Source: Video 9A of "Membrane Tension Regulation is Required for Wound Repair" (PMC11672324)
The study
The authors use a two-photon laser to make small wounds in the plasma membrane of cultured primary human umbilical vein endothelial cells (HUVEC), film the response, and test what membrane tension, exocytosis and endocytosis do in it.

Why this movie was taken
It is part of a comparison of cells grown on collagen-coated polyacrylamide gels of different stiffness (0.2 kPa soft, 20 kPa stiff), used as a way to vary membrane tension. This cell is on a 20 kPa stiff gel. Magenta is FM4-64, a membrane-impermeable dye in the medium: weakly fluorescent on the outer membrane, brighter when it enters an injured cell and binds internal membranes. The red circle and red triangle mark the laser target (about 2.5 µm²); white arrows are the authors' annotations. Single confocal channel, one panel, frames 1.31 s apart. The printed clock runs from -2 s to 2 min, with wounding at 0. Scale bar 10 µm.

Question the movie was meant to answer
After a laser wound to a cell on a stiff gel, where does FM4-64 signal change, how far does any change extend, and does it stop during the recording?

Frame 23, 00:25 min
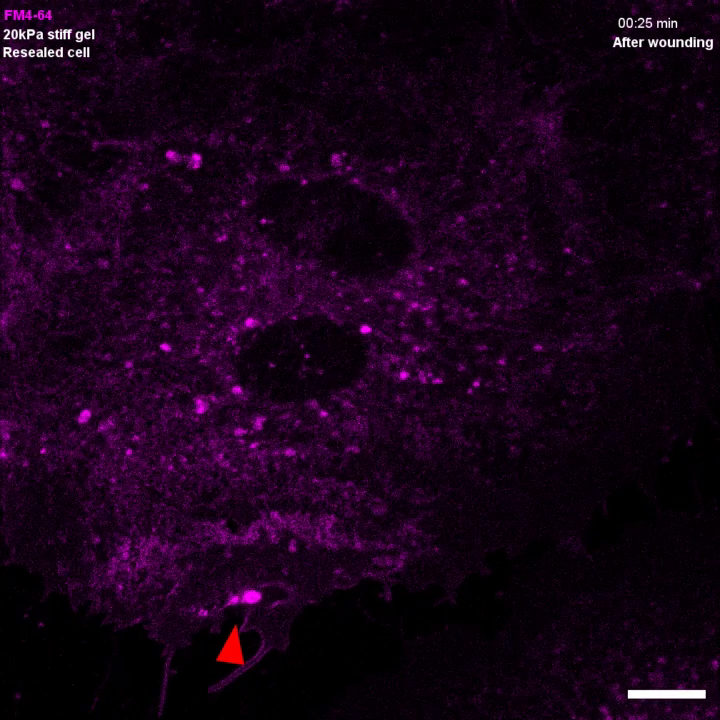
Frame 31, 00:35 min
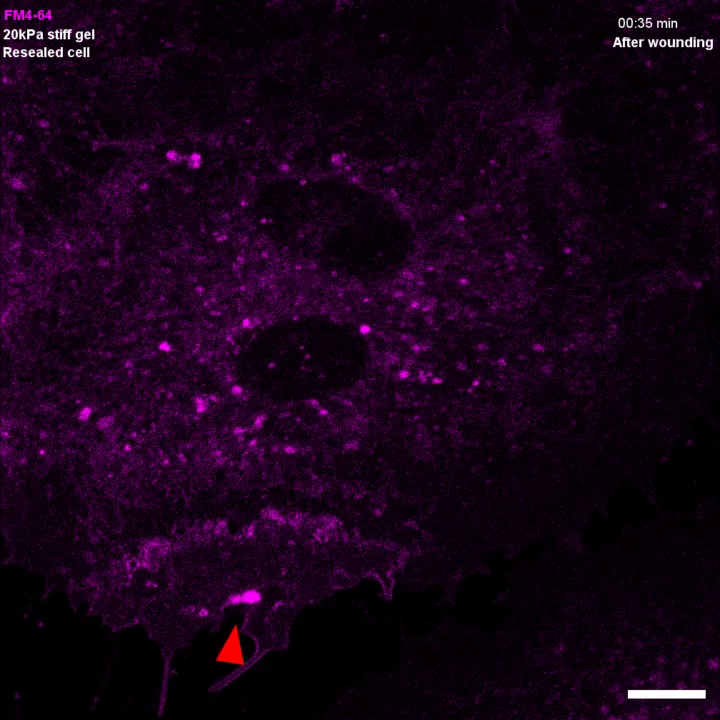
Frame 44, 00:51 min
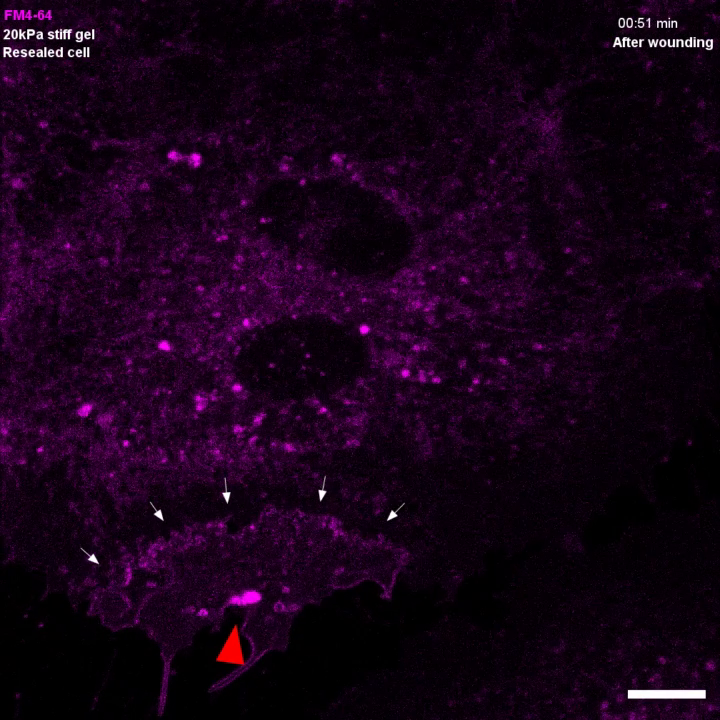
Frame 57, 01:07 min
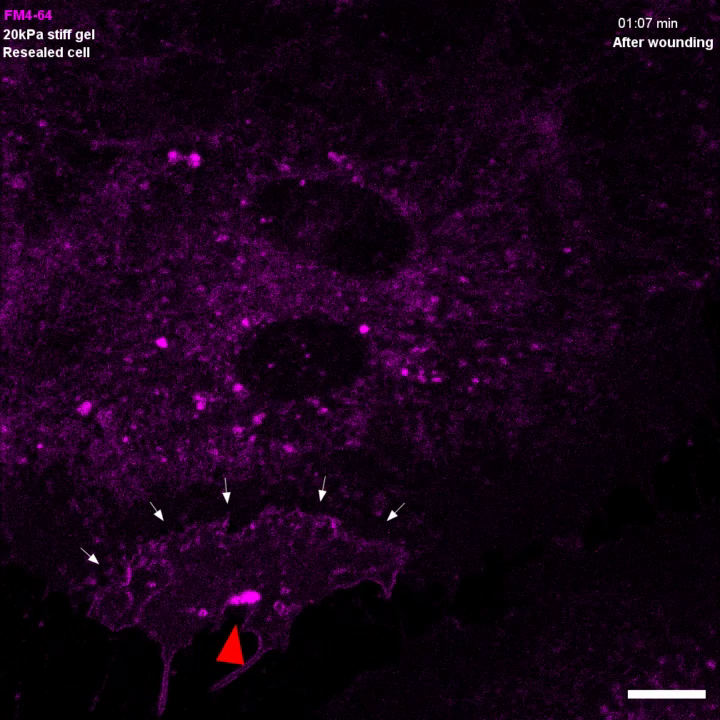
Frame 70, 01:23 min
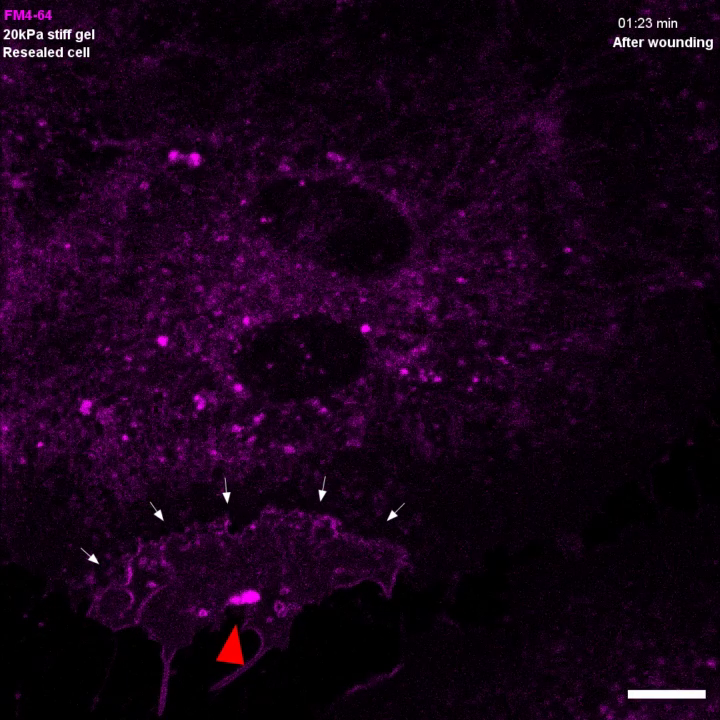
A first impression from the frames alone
The boundary is about twice as wide along the edge as it is deep, so it is not an equal-radius front from the wound. Seen: the arc reaches roughly 20 µm from the target along the edge on each side but only about 11 µm inward, and its ends lie near projecting points of the free edge. A threshold of dye or calcium spreading evenly from a point would give a more semicircular line. Inference: an existing structure, such as transverse actin arcs, the border between lamella and organelle-rich cytoplasm, or edge adhesions, may set where the partition forms. Tapering thickness or anisotropic diffusion could also flatten the front.

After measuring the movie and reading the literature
Wound seal line is flat, not semicircular
In this one laser-wounded blood-vessel cell, the dye-marked line that walls off the damaged edge reaches about 20 µm sideways but only about 11-12 µm inward, although dye had already labelled the cell beyond that line; why the line lies there is untested.

The flat shape is seen in one cell and in none of five other movies, and its cause could not be tested: there is no actin, adhesion, calcium or height signal for this cell, and the one available landmark failed the test.

What is seen. FM4-64 ends up enclosed in a strip of lamella behind a sharp curved line. It lies 11.2-11.6 µm straight inward from the target but about 19 and 22.7 µm away at its ends; the distance varies from 9.9 to 23.1 µm, and the best circle has a 35 µm radius with its centre outside the cell. Unwounded regions do not drift. A semicircle at an edge is itself twice as wide as deep, so the finding should read: half-width about 1.8 times depth, full span about 3.5.

The order of events is more informative. FM4-64 brightens cytoplasm 14-24 µm inward by frames 5-6, beyond where the line will form. A broad band appears over frames 12-23 and sharpens by about frame 30. Outside it a crescent falls back to baseline and organelles creep inward by about 1-3 µm. Video S2 repeats this order: beyond its final line, at 7.5-10 µm, dye is up 74% at frame 4 and falls to 15% by frame 45, while inside it keeps climbing. So in 2 of 2 movies with a sharp arc, the line is not the limit of dye reach. That it is resealed membrane is inference.

What went against this. Early brightening tracks pre-wound brightness (r = 0.44), so membrane content contributes. Direction hardly matters once normalised (r = -0.10), so inward spread is not slower, but I cannot say it is faster. In S2 a deeper ring kept brightening.

The proposed pre-existing structure is not shown. The granular border lies 4-5 µm further in and does not follow the arc, and in S2 the line forms short of the GFP-rich body; actin arcs and adhesions stay open. A long or moving wound may contribute. S2's zone is not flattened, S8's is compact, S1 and S9B lack a sharp arc. Stills in Fig. 5B and 6A look elongated, those in Fig. S11E compact, and Fig. S9B, C, E show no arc.

The paper outlines the same delineation site and plots its area, without shape in the passages read. This is a geometric detail of a known repair zone, worth measuring in the authors' existing cells.

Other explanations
1. Equal-radius dye front or threshold from the target. Against: distance 9.9-23.1 µm, dye beyond the line early in 2 of 2. For: S2's zone is near semicircular. About 7%; calcium threshold not imaged.
2. Flattening by slower inward spread. Test: at 18-24 µm, frames 5-6, relative rise is 0.48-0.58 in inward sectors (60-120 degrees) against 0.23-0.37 in the others; 50% rise frame 6 inward, 9-10 in edge sectors. Against my reading: over 168 blocks relative rise hardly depends on direction (r = -0.10), and at 14-18 µm one edge sector (0.67) matches inward ones (0.40-0.76). So inward spread is not slower; that it is faster is not established. About 12%.
3. Border of granular cytoplasm. For: averaged pre-wound step 4-5 µm inside the arc. Against: contrast at the arc 0.087 versus 0.19 further in; column correlation -0.17 to 0.08; in S2 the GFP-rich body begins at about 9-12 µm, line 6-7 µm. About 12%. Only two pre-wound frames, so the test is weak.
4. Actin arcs or edge adhesions: smooth large-radius curve and ends near edge corners are compatible; untested. About 20%.
5. Long or moving wound: bright patch spans about 13 µm along the edge; distance from it CV 0.18 versus 0.20 from target. Little gain, but true opening unknown. About 30% as contributor.
6. Constant distance from the free edge: CV 0.34. Rejected.

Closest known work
Nearest opened: PMC11672324 (source), same zone and dye, area larger on stiff gels. What is left as new: its flattened contour in one cell, and the order (dye beyond the line first, then line) in two cells. PMC10161044 (opened, keyword passages only): same HUVEC laser system, early endosome exocytosis as membrane source; no contour result in passages returned. Openings only, not opened: PMC5696365 (annexin A4/A6 at wound edges), PMC9527316 (S100A11, endothelial resealing), PMC11387490 (septin/actin domains), PMC8509258 (actin review), PMC13762749 (ESCRT-III ring around large wounds). The vesicle-fusion patch idea is established knowledge, recalled and not checked in a paper here.

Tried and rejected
Steepest-drop detection along rays caught puncta; thresholded regions leaked into the cell body. The frame-3 patch mask included the scale bar; its box and its centroid are discarded. Distance to patch barely beat the target, distance to free edge did worse. Granular-border test negative. Motion measurement failed once, rerun. S1 as a thickness test: no sharp arc. S9B extents: thresholded dye gain spread widely, no arc to measure. My first claim that spread was faster inward was weakened by a check.

